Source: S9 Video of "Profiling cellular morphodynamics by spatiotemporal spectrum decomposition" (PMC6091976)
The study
The authors track the edge of migrating Cos7 cells (monkey kidney, fibroblast-like), break local protrusion and retraction velocities into instantaneous frequencies and amplitudes (Hilbert-Huang transform), and use these to classify edge behaviour and relate it to signalling.

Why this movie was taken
It maps the classification back onto a single spontaneously moving cell on fibronectin, expressing a dual-chain FRET biosensor for Rac1 activity (the cell of S8 Video). The grey image is the cell; which biosensor channel or ratio it shows is not stated. Outlined blocks along the edge are computed sampling windows (outer layer, nominally 3 µm wide and deep), not cell structures. Their colour is the motion regimen assigned by statistical region merging of edge velocity features: 1 grey, 2 cyan, 3 blue, 4 red. Colours do not show Rac1 activity; a grey window can resemble the cell image. Single panel, epifluorescence, 40x, one frame every 5 s, clock (min:s) 00:00 to 19:55. Scale bar 30 µm.

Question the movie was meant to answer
How are the classified edge motion regimens distributed around the cell periphery, and does a given edge sector keep its regimen over time?

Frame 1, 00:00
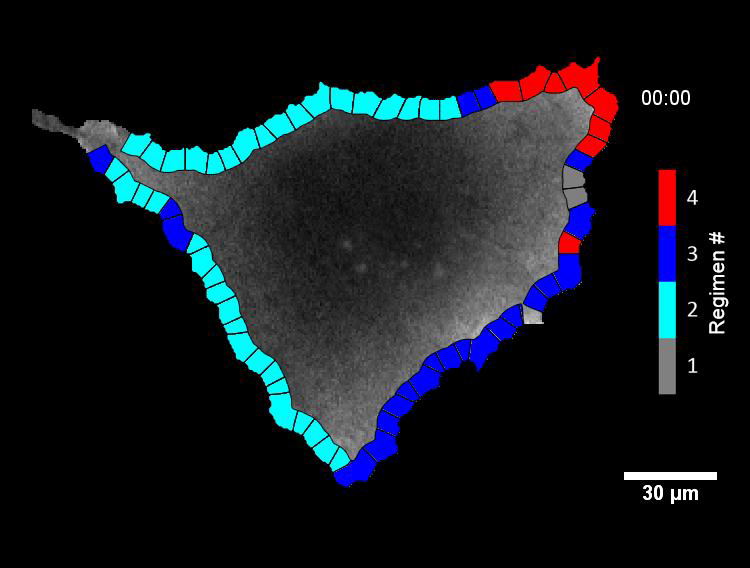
This Cos7 cell crawls on fibronectin by cycling its edge between protrusion and retraction. In such cells, Rac1 activates the WAVE complex and so Arp2/3 (PMC9481577), whose branched actin pushes the membrane outward, while integrin adhesions grip the fibronectin and actomyosin tension pulls the edge back. How these processes balance locally should set how fast and how far each sector moves. The experiment asks whether those sectors have distinct, lasting motion habits, by sorting edge velocities into four regimens.

The cell is already spread into a polarised triangle, with a thin process drawn out from one corner, probably a retraction tail, although a single frame cannot show direction. Its regimens are grouped rather than scattered: regimen 4 occupies the broad corner opposite the process, regimen 3 most of the margin from there to the third corner, and regimen 2 nearly all of the two sides flanking the process. Regimen 1 appears in only a few windows among the regimen 3 stretch. Neighbouring sectors therefore seem to share machinery, though region merging itself favours contiguous patches.

The grey signal matches the normalised Rac1 FRET map of the same cell in S8 Video, so brightness reports Rac1 activity: about 0.05 in the centre, 0.17 along the edge, and highest at the broad corner and the margin below it. Distances here use this movie's scale bar, which makes the windows about 6 µm across, twice their nominal 3 µm, so they may be overestimated about twofold.

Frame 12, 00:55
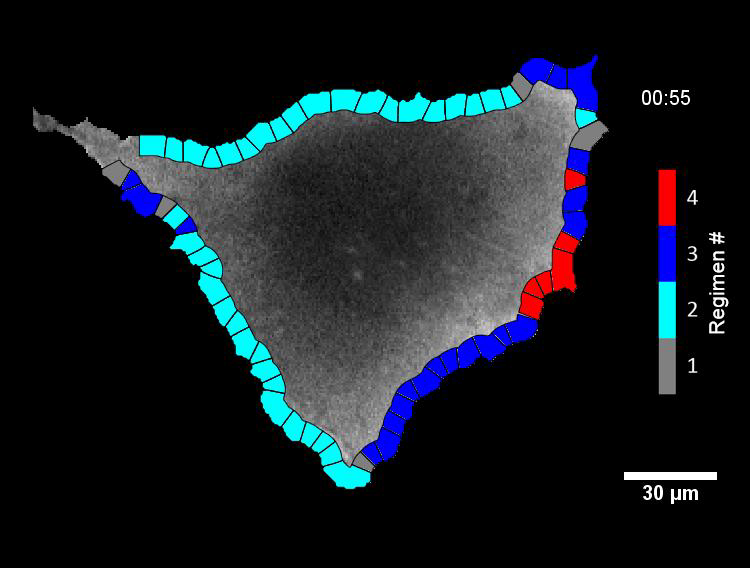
The cell redistributes its regimen 4 edge and reshapes its broad corner without moving much as a whole, so regimen seems to be a transient local state on this margin but more lasting on the flanks. Regimen 4 steadily gives up the broad corner, leaving it mostly in regimen 3, as the corner's outer face pulls back by about 6 µm while its upper edge pushes out by nearly as much. Meanwhile regimen 4 spreads within about 20 s from a single window along the middle of the same margin, around a blunt bulge, and then holds there while that edge changes little.

The upper flank keeps regimen 2 almost throughout. The lower flank mostly does too, except beside the process, where windows of 3 and 1 break it up by 00:55; regimen 2 then takes over the lower corner. The margin just above that corner stays in regimen 3.

Probably actin assembly and adhesion turnover are reorganising at the corner and bulge, while more stable adhesions and contractile bundles hold the flanks. None of these is imaged, and the labels alone do not show a signal travelling between sites.

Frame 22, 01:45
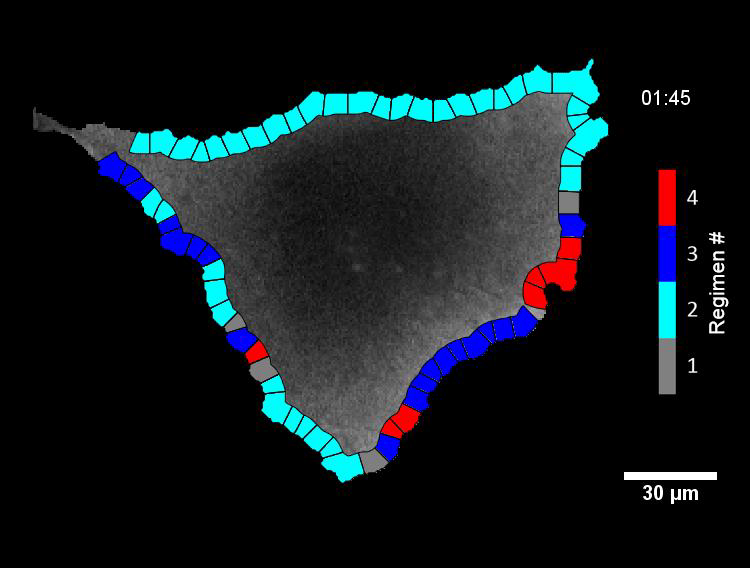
The broad corner leaves regimen 4 behind while one flank becomes more variable. The corner went from regimen 4 to 3 earlier and now passes to 2, starting on its outer face and including the whole corner by 01:45, while its upper edge draws back by about 3 µm. If the numbers rank activity, which is a guess, this is a stepwise calming, perhaps as adhesions mature and actin assembly slows.

The bulge keeps regimen 4. Nearer the lower corner, where the margin advances by roughly 4 µm, a second regimen 4 patch grows from one window to several by about 01:30, then shrinks. A local burst of branched actin would fit, unimaged here.

The two flanks now differ clearly. The upper flank stays almost entirely in regimen 2. The lower flank breaks into regimen 3 patches, first near the process and later midway along, where regimen 4 and 1 windows also appear; it retracts beside the process and pushes out a few micrometres just beyond.

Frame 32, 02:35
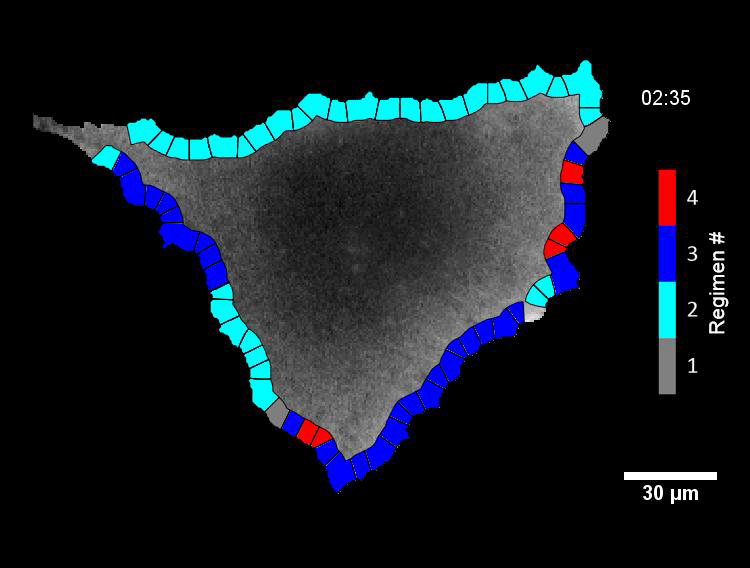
The cell's settled broad corner proves only temporarily quiet. Its outer face returns to regimen 3 by 02:10, regimen 4 then takes most of the margin between corner and bulge at 02:20, and by 02:35 only small patches remain. The bulge itself drops to regimen 3, while the edge just above it pulls in by a few micrometres, still in regimen 4. My earlier "stepwise calming" therefore looks more like one phase of a cycle.

The lower corner switches from regimen 2 to 3 as its tip extends a few micrometres. Beside it, the margin loses its regimen 4 patch, and a new one appears across the corner on the lower flank, where the edge draws in slightly. Regimen 4 thus does not simply mean protrusion; probably actin assembly and contraction both feed it.

The upper flank returns to regimen 2 after brief regimen 3 near both ends. On the lower flank, regimen 3 consolidates beside the process, whereas the midway patches revert to 2.

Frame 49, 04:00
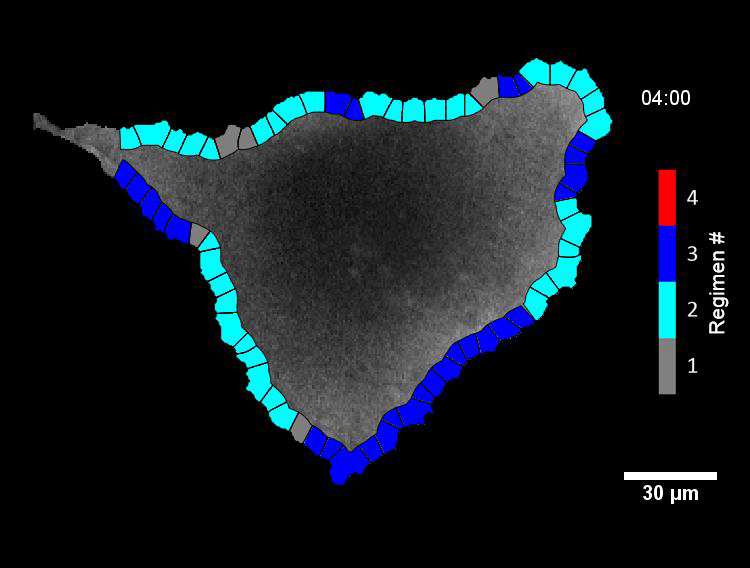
The cell shifts its regimen 4 edge again, this time to the upper flank, so even the steadiest sector is not exempt. As regimen 4 leaves the lower flank and the corner-bulge margin by about 03:05, a short upper-flank stretch passes through regimen 1 into regimen 4 by 03:20. By 03:45 the patch lies some 10 µm nearer the broad corner, with a separate window closer to the process; by 04:00 both are gone. The edge there barely moves, perhaps because brief actin assembly and contraction nearly cancel. A sideways-spreading signal is possible but unproven.

The bulge settles into regimen 2 while the indentation above it fills by a few micrometres, so regimen 2 does not mean an immobile edge. Regimen 1 both precedes regimen 4 and borders it, so label order at one site is a poor guide to how active that edge is.

On the lower flank the cell withdraws a small spur between 03:20 and 03:45, probably as adhesion gives way to tension. The margin from lower corner toward bulge keeps regimen 3 throughout, now the most durable sector.

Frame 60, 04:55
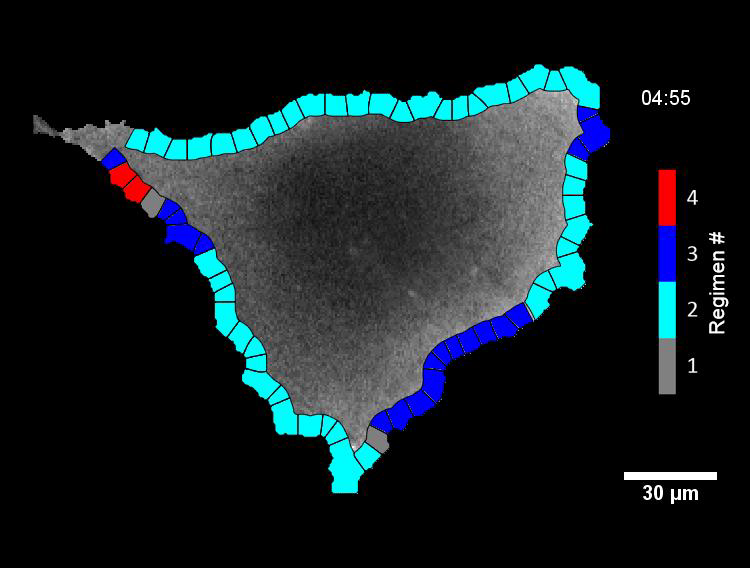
The cell sharpens its lower corner into a spike: the edge draws in by several micrometres on the flank side and midway up the corner-to-bulge margin, while the tip extends about 3 µm. In other fibroblast-like cells, actomyosin bundles pull edges into concave arcs between adhesive anchors. Something similar is likely here, with a well-adhered tip, though neither is imaged.

As the corner changes shape, regimen 2 advances along the lower flank from 04:30, takes over the tip by 04:45 and rounds it by 04:55. The corner-to-bulge margin thus loses its lower end but keeps regimen 3 elsewhere, even where it retracts, so it is durable in label rather than position.

Beside the process, regimen 4 appears by 04:30 in one window and then two, with little net movement. Regimen 1 again borders it and several 2–3 boundaries, so it may mark transitional edge. The upper flank returns wholly to regimen 2, supporting that as its default state despite brief excursions.

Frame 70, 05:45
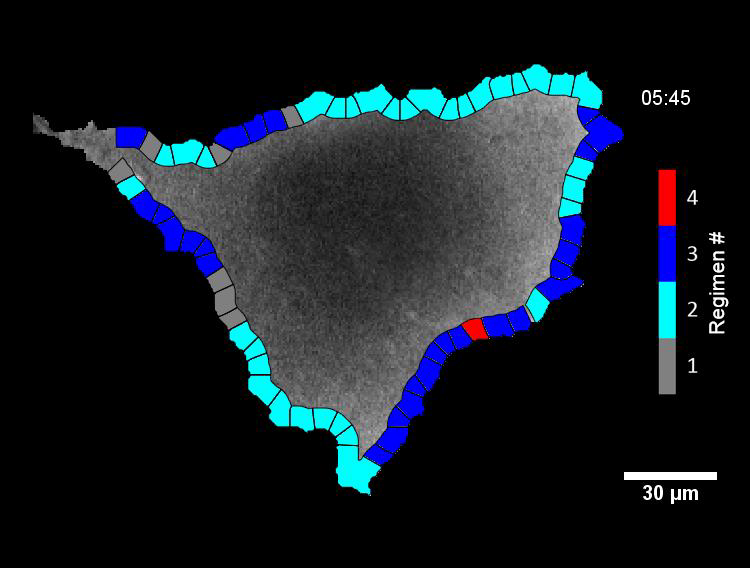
The cell straightens its corner-to-bulge margin, as expected if a contractile edge is pulled taut between anchored ends. The convex step there draws in by roughly 5 µm while the notch beside the lower corner fills, so tension and local protrusion probably act together. Regimen 3 reaches the corner tip again by 05:10, which repairs its earlier loss.

The bulge narrows into a small point as the margin above it retracts, passing from regimen 2 to 3. The broad corner's outer projection extends about 4 µm, keeping regimen 3. Near the process, the upper flank adopts regimen 3 from 05:20 with slight retraction, while regimen 4 leaves the lower flank. There, regimen 1 borders advancing regimen 3, supporting its transitional role.

At 05:35 labels switch in many separate sectors at once, then largely revert by 05:45 without matching shape changes. This is probably reclassification, so I gave brief earlier excursions, and the spreading signals I suggested, too much biological weight.

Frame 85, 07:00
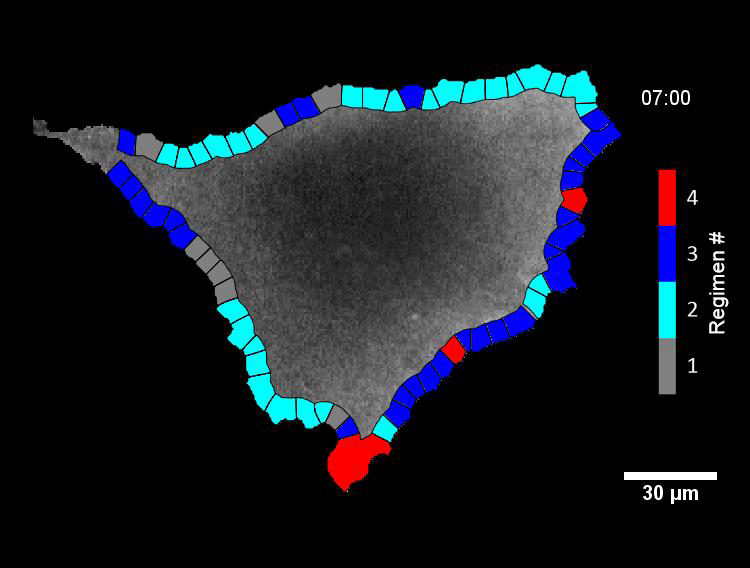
The cell swings its spike-like lower corner toward the lower flank by about 3–4 µm without widening it: the flank side pushes out between 06:30 and 07:00 while the side facing the bulge draws in by a similar or greater amount. Farther along the concave margin the edge instead fills by 2–6 µm, so protrusion and contraction probably act side by side here, through branched actin and actomyosin that are not imaged. The swing happens while the corner is in regimen 2; regimen 4 covers it only at 07:00, too late to explain the movement and possibly brief.

The upper flank likewise fills its scallops by up to about 4 µm while mostly keeping regimen 2. Its regimen 3 patch lies farther from the process after 06:35, with regimen 2 behind it, although window shifts could contribute.

The broad corner's outer face becomes mainly regimen 3 from 06:00 and retracts slightly between its projection and the bulge. Midway along the lower flank, regimen 1 persists throughout beside regimen 3, so I was wrong to treat it as merely transitional.

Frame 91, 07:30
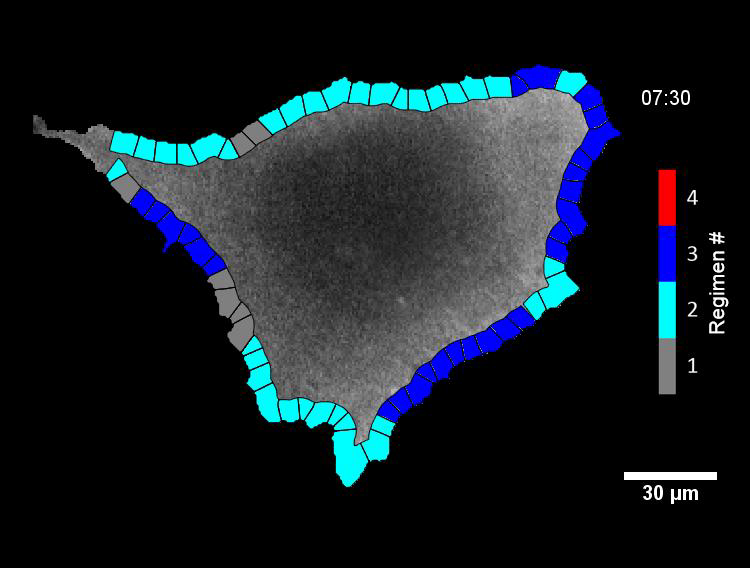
The cell's lower corner reverses its swing: its flank side draws back by about 3 µm while the other side stays nearly still, so the corner narrows, probably because tension now exceeds actin assembly on that face. Regimen 4 does prove brief: it holds the corner until about 07:10, then gives way to 3 and, by 07:25, mainly to 2, so it marks the turn from protrusion to retraction. One or two oversized windows cover this corner, so a single label represents a large, possibly mixed edge.

The adjoining margin toward the bulge advances by roughly 2 µm and keeps regimen 3. The last isolated regimen 4 windows vanish together at 07:25, which again suggests reclassification rather than a cell-wide signal.

The upper flank drifts back to its default regimen 2, whereas the broad corner's outer face stays mostly in 3 and the bulge turns to 2. On the lower flank, the regimen 3 sector extends a thin spur of about 3 µm from 07:25, perhaps a filopodium-like actin bundle, although its overall label does not change.

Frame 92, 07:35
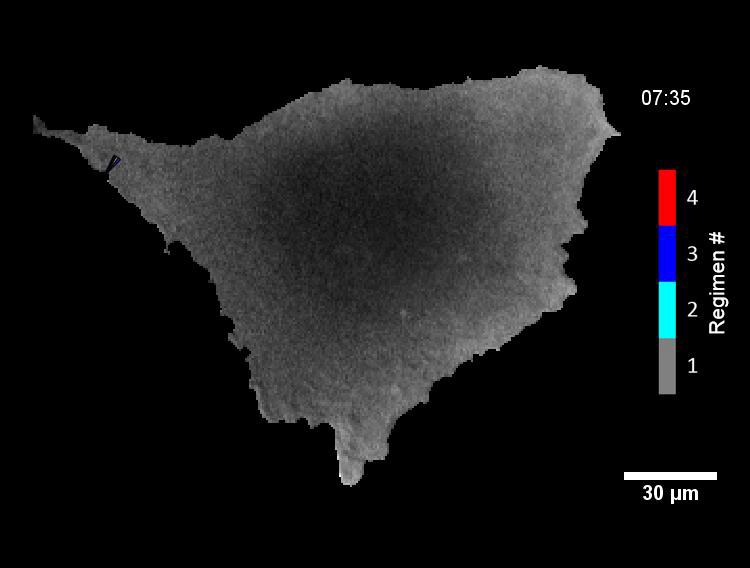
The cell's motion does not visibly change in these 5 s. Its outline, including the fine spur on the lower flank, matches 07:30 to within about a micrometre. The regimen map nevertheless vanishes, except for a few collapsed windows beside the base of the process. This is almost certainly a failure of window placement, so the loss of labels says nothing about edge activity, and regimen persistence cannot be judged here.

The uncovered margin shows that the lower corner carries a finger several micrometres wide, reaching about 8 µm beyond the shorter step beside it. The finger's end and the broad corner's projection keep high Rac1 activity right up to the membrane. The whole cell is darker than at 07:30 because the FRET ratio itself falls, by about 30% along the edge and by similar or smaller fractions elsewhere. A drop this fast, in every sector at once and without any shape change, is more likely a measurement fluctuation than Rac1 switching off.

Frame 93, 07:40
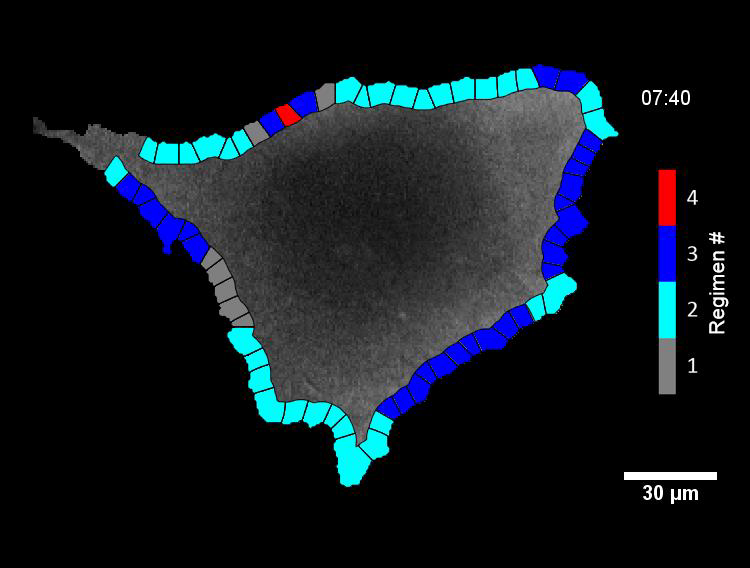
The cell keeps almost the same outline over these 5 s, and its regimen map returns in the arrangement described before the gap. That supports a window-placement failure at 07:35 and shows that sector identity carried across it: regimen 3 still holds the corner-to-bulge margin, the broad corner's outer face and the lower flank beside the process, spur included, while regimen 2 holds the lower lobe, the bulge and most of the upper flank.

The exception is midway along the process-side half of the upper flank, where one regimen 4 window sits between regimen 3 windows, with regimen 1 at each end. This nested order would fit a small focus of changeable edge activity, perhaps local actin and adhesion turnover, but the membrane there barely moves, and a single window could equally be reclassification.

Regimen 1 also fills about five windows midway along the lower flank, between 3 and 2, so it can border other regimens and still persist as a sector.

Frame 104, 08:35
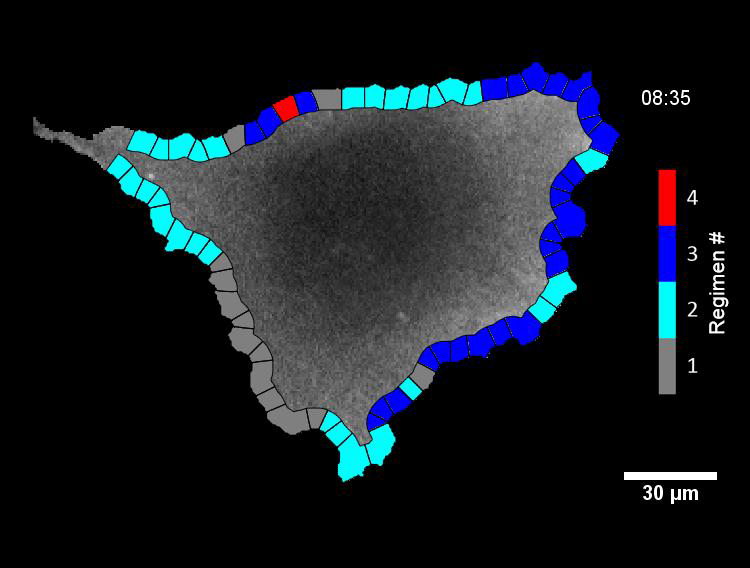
The cell fires a brief protrusion from the upper flank and then begins to withdraw it. The regimen 4 focus grows from one window to about three by 08:00, as the membrane there pushes out. By 08:10–08:15 it forms a shoulder roughly 4 µm beyond its earlier line, which has lost about a third of its height by 08:25 and over half by 08:35, when one regimen 4 window remains. This focus therefore reflects real edge motion, against my suggestion of possible reclassification. A short burst of branched actin that failed to gain lasting adhesion would fit, though neither is imaged.

On the lower flank the cell retracts the thin spur as regimen 3 gives way, partly through 1, to regimen 2. Regimen 1 spreads to the lower corner's shoulder as a 3 µm advance of that edge slows almost to a halt, suggesting a quiet state.

The corner-to-bulge margin divides its behaviour: it advances several micrometres near the bulge but hollows nearer the lower corner, where windows of 1 and 2 interrupt its durable regimen 3. Meanwhile, regimen 3 extends around the broad corner onto the upper flank.

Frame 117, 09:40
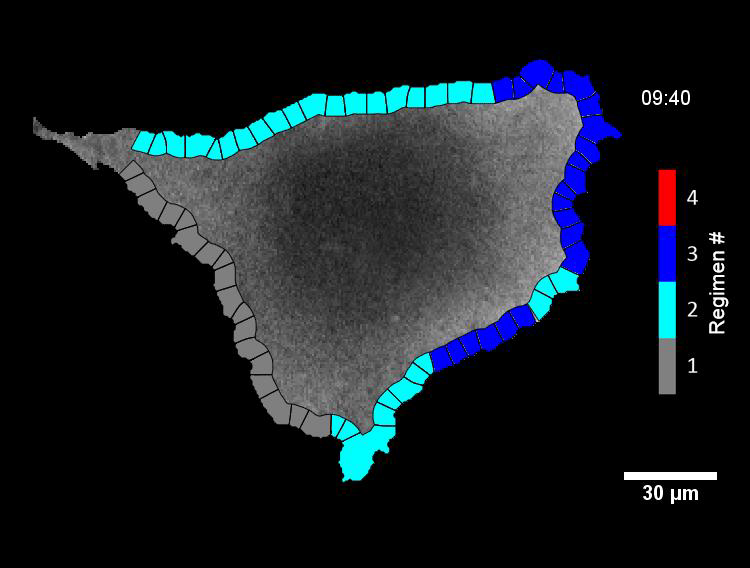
The cell sorts its periphery into longer, more uniform behavioural sectors. The lower flank settles most: regimen 1 extends in steps toward the process, covering the whole flank by 09:40, while most of that edge shifts only a micrometre or two. Beside the process the edge first draws in by about 4 µm in regimen 2, then takes the label as it slows. This strengthens the reading of regimen 1 as a quiet state, probably with adhesion and contractile tension balanced. The upper flank is back in regimen 2 by 08:45 with its protrusive shoulder fully withdrawn, again its default.

The broad corner's outer face remains active. Regimen 4 marks its projection only briefly at 08:45; regimen 3 then covers the face as the projection narrows into a spike and the notch nearer the bulge fills by about 7 µm, perhaps through local branched actin.

The corner-to-bulge margin withdraws the several-micrometre advance it had made near the bulge and straightens while keeping regimen 3 there, so this regimen can span both phases of a protrusion–retraction cycle. Its end near the lower corner joins the lobe in regimen 2, so that margin's label is durable only in part.

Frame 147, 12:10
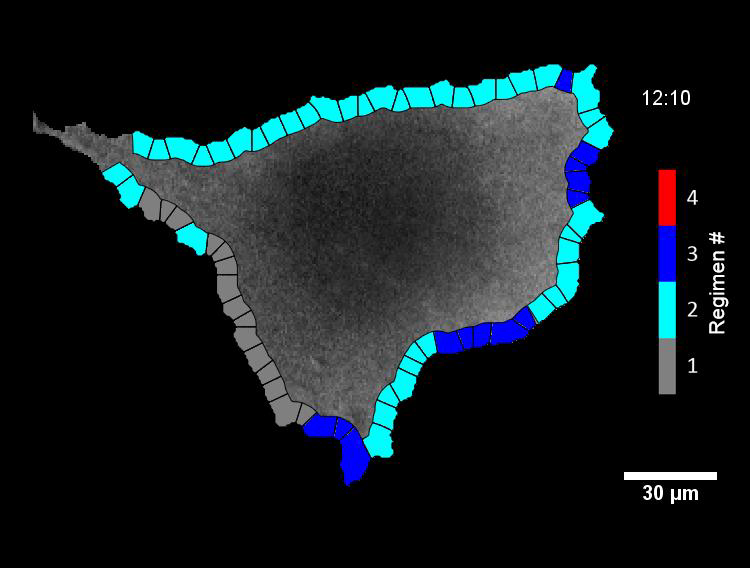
The cell confines its regimen 3 edge to shrinking pockets while most of the broad corner changes to regimen 2. From 10:05 this regimen replaces 3 piecemeal around the corner, then the upper flank returns wholly to it by 11:20. Regimen 3 persists in the notch between corner and bulge, and the bulge itself passes briefly through 3 and a little 4 around 10:40–11:00.

The cell still moves its regimen 2 edge: the corner's spike shortens by about 3 µm, and a new point extends roughly 5 µm below the notch after 11:20, probably through local branched actin.

The corner-to-bulge margin hollows by about 5 µm near the lower corner, consistent with contraction between adhesive anchors. Its regimen 3 stretch shrinks to two windows by 11:45, then recovers to about five. The lower finger thins and extends by about 3 µm by 10:25, turns to regimen 3 from 10:35 and withdraws by 11:55; it shows 3 again at 12:10 with little extension, so the label follows its length only loosely.

The lower flank mostly keeps regimen 1, and its middle moves little. Beside the process, however, a bump of about 5 µm grows partly in regimen 1 before turning to 2, so regimen 1 is usually but not always quiet.

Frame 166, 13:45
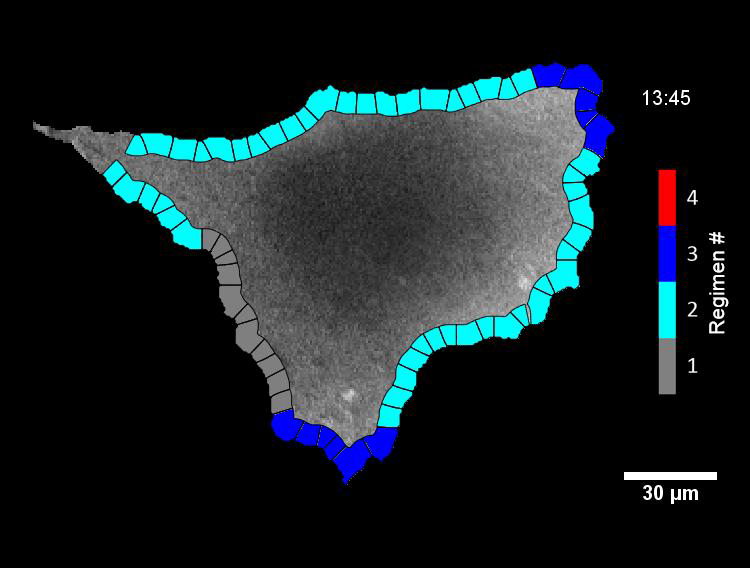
The cell concentrates regimen 3 at its two protruding corners and loses it from the margin between them. There the stretch shrinks and is gone by 13:05, while the edge retracts only 1–3 µm, so the sector I called most durable does not last.

At the lower corner the cell fills the recesses on both sides of its finger by several micrometres, producing a wedge whose tip barely advances. Branched actin spreading between anchored points would fit. Regimen 3 extends over both shoulders by 13:45; regimen 4 never holds more than one window there, from about 12:15 to 12:50 and in single flickers near 13:30.

The upper flank raises its shoulder by 1–3 µm while hollowing by about 3 µm toward the process, nearly all in regimen 2, again showing that this label permits real motion. The quiet regimen 1 sector is eroded from both ends.

Small spots of high FRET ratio appear inside the lower corner by 13:00 and later near the bulge. They could be vesicles or macropinosomes carrying active Rac1, although bright or thick organelles can also distort a ratio.

